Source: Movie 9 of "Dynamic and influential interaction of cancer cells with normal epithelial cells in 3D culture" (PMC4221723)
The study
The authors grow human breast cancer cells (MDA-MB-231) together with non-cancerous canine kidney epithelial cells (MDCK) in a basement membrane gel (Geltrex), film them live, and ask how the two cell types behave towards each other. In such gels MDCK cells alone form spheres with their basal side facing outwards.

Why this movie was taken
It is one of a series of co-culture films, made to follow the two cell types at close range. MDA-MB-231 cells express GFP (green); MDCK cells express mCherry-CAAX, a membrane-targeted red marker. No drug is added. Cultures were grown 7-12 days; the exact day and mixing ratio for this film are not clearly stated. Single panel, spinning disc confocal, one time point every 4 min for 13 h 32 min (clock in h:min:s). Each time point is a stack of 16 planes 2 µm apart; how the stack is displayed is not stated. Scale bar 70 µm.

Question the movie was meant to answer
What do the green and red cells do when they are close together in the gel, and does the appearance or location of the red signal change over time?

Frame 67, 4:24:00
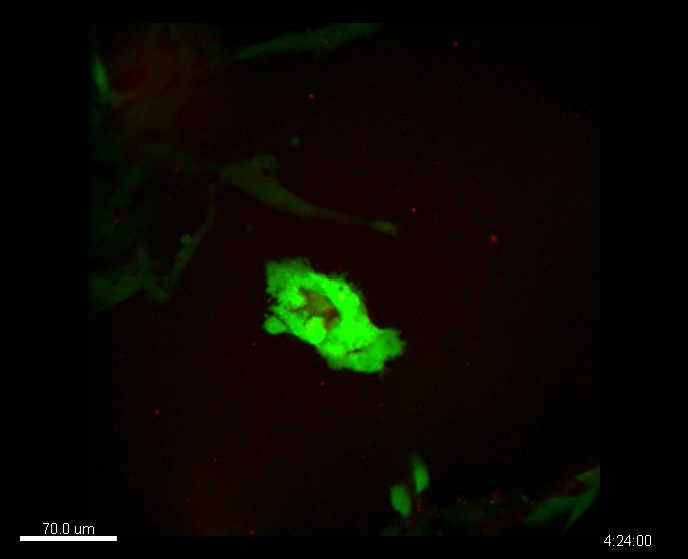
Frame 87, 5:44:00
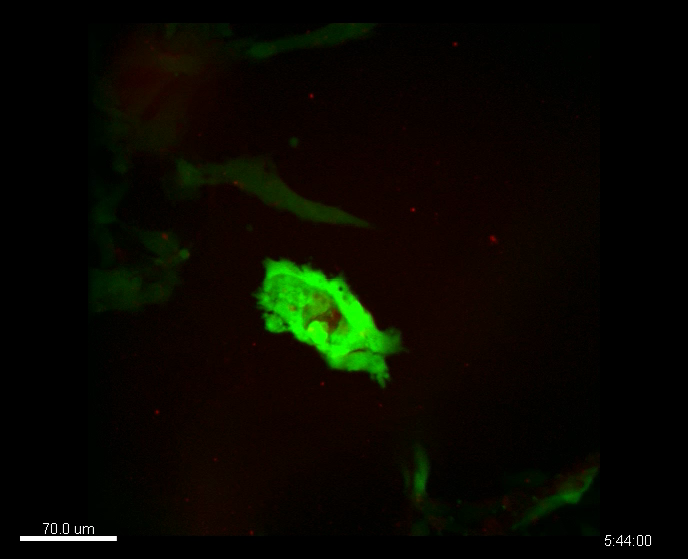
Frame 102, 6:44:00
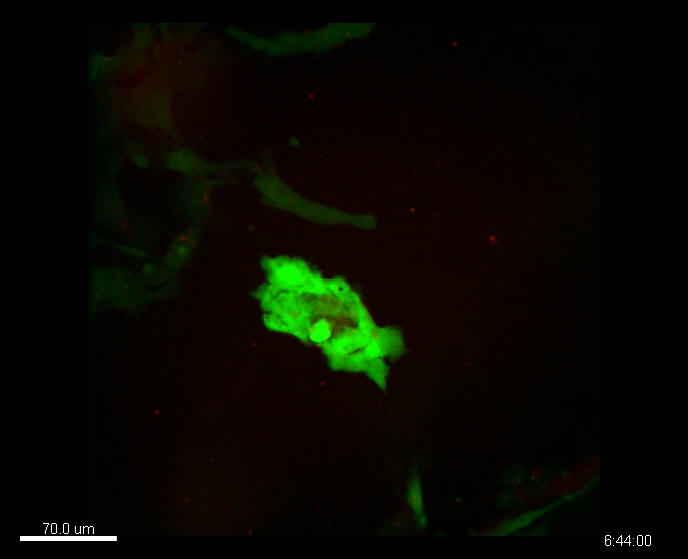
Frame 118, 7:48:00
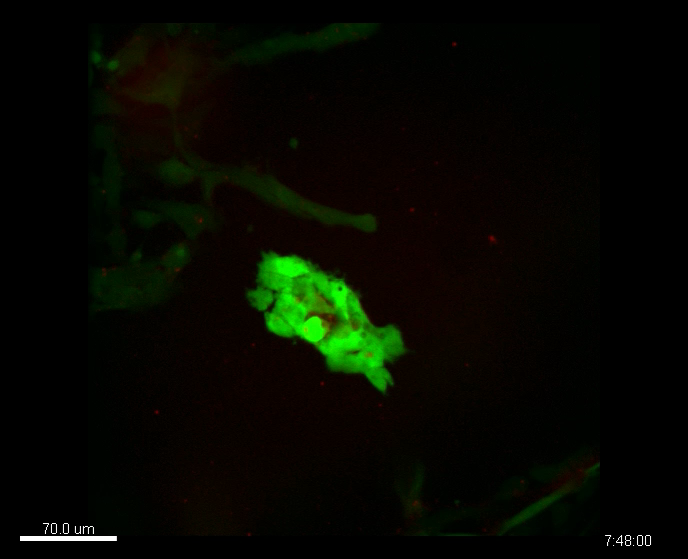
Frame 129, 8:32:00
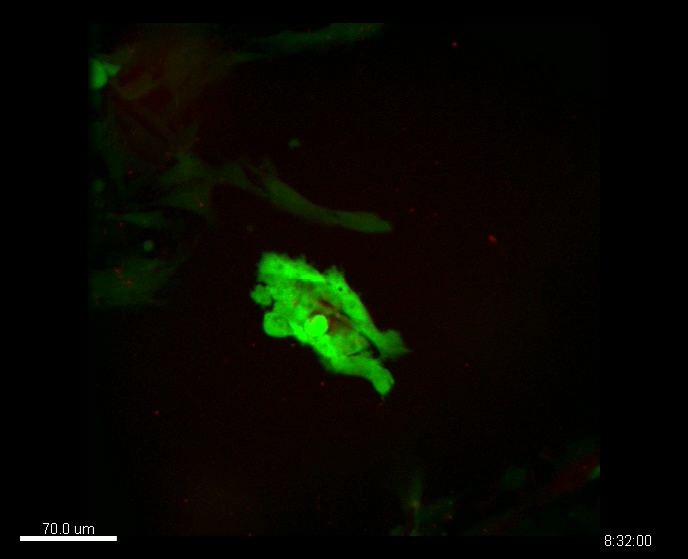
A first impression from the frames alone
A cancer cell stays a smooth ball for over six hours, blebs within minutes of its neighbour, then recovers without visible division. Seen: a smooth disc about 15 µm wide persists from about 3:44 and gains a rounded partner by 9:12. The partner turns jagged at about 10:20 and the original by 10:24. The original contracts to a star, spreads, clumps and is a smooth wedge by 13:04, carrying an mCherry spot throughout; the partner's place holds beads. Known: ordinary mitotic rounding is much shorter, and late apoptosis is not normally followed by respreading. Inference: possible explanations are mitotic arrest with slippage, temporary enclosure by another cancer cell (cell-in-cell) followed by escape, or recovery after a stress or death signal. The near-synchronous onset suggests a shared mechanical trigger or a signal from the failing partner. Identity rests on one mCherry spot.

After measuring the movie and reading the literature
Two rounded cancer cells turn jagged and merge
In one film, two touching bright cancer cells beside a clump of normal-cell debris turn jagged within about 4-8 minutes of each other and fuse into one over-exposed patch, but the film cannot show that one of them stayed a ball for six hours, or that one died and the other recovered.

What the claim needs first: depth planes, a DNA marker and a death marker. None is available, so its causes are untested. One event in one pair of touching cells is all there is; the full sequence appears in 0 of 5 other movies opened.

The event itself is real. Beside the red debris lies a bright cancer cell, and by about 9:08-9:12 it has a round neighbour. At 10:20 the neighbour's edge turns jagged, and one or two frames later so does the first cell's. No frames repeat, and a reference part of the colony does not brighten with them.

The story built on it is not supported. A smooth ball for six hours is not shown: the outline alternates between compact and notched (circularity about 0.8 to 0.4), with heavy saturation early on. The cell is not seen to contract to a star: the right disc covers about 190 pixels and the jagged body 700-800, because two outlines fuse. The neighbour's place stays bright, and beads lie about 13 µm away. The red spot meant to prove identity is dimmest just then, on the rim of the red store.

Some measurements go against my own reading. Bead-like peaks rise from 0-1 per frame to 2-3 at frame 155 and 3-7 after frame 162, in step with the jagged edge, so the neighbour could be shedding them. And in the cancer-only films, where round bodies last for hours, 0 of 7 inspected endings showed a clear single cell turning jagged and respreading. The authors do report round-to-spindle changes there.

For comparison, plain death in Movie 11 yields a lasting bead cluster within about ten minutes. Here the signal around both cells rises by about a fifth instead, though saturation and overlap could hide a loss.

I put about 50% on overlapping cells that ruffle or bleb and spread over one another. Rivals: death of the neighbour (18%), its ordinary division (17%), focus or depth shift (7%), cell-in-cell escape (5%), and slippage or recovery from apoptosis (3%).

The nearest known result is spontaneous and mechanically reversible blebbing in this same line; rounder bleb-bearing forms occur in dense gel, and recovery after apoptotic blebbing is known in treated HeLa cells. Only the timing in this pair is left as new, and two touching cells seen once do not show a signal. Figure 3E is this movie's snapshot and does not address it. Low interest unless the original planes show otherwise.

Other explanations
(1) Partner dies by apoptosis while the original overlaps or covers it: about 0.18. For: beads rise from f155-162, one frame before the jagged edge. Against: beads are about 13 um off, its zone stays bright, and the visible death in Movie 11 becomes a lasting bead cluster in 5-10 min. A covering cell could hide GFP loss; a third, dimmer cell could shed the beads. (2) Mitosis of the partner, round about 68 min, with exit blebbing: about 0.17. For: duration (general knowledge), blebs then spreading. Against: no paired daughters seen; the dark void about 3 um wide at f152-160 is not a clear plate; no DNA marker. (3) Focus or depth change: about 0.07. For: the right body fades at f143-148 (60-97 px >230) and brightens again; sharpness rises slightly. Against: the reference does not brighten. (4) Cell-in-cell and escape: about 0.05. No rim seen, but saturation and lost z-planes prevent exclusion. (5) Mitotic slippage or recovery from apoptosis in the original: about 0.03. Sustained rounding and identity are not shown, and no reporter.

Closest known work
Nearest: PMC9016622 (opened in passages): MDA-MB-231 cells bleb spontaneously in standard culture, and blebbing caused by deformation reverses on release; same line, reversible blebbing, but under a press and not in a gel colony. What is left as new is only the near-simultaneous timing in one touching pair, cause untested. PMC4221723 (opened): same cells; reports round-spindle interchange, not this pair. PMC11327030 (opened in passages): rounder, bleb-bearing MDA-MB-231 in dense 3D collagen; populations, no timed pair. PMC6170572 (opened in passages): HeLa recover after apoptotic blebbing when the inducer is removed; no inducer or caspase marker here. PMC7614879 (opened in passages): respreading after mitosis in MCF10A; no division shown here. PMC5505699 (opened in passages): mitotic entosis, most inner cells die; no enclosure shown here. PMC7563411 (search abstract only): entotic cells may leave alive.

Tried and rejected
Repeated or spliced frames: none. Whole-field refocus as sole cause: reference does not brighten, sharpness rises slightly. Threshold 200 outline: unusable, neighbours join. mCherry spot as a secure tag across f136-156: rejected. 'Beads clearly precede and so exclude the partner': withdrawn after the per-frame count. 'The cancer-only films show the same respreading': not found, 0 of 7 track ends, several blurred or multi-cell. Automatic tracks mix cells and aggregates, 9-21 um. First script failed; first cell-in-cell search gave nothing relevant.

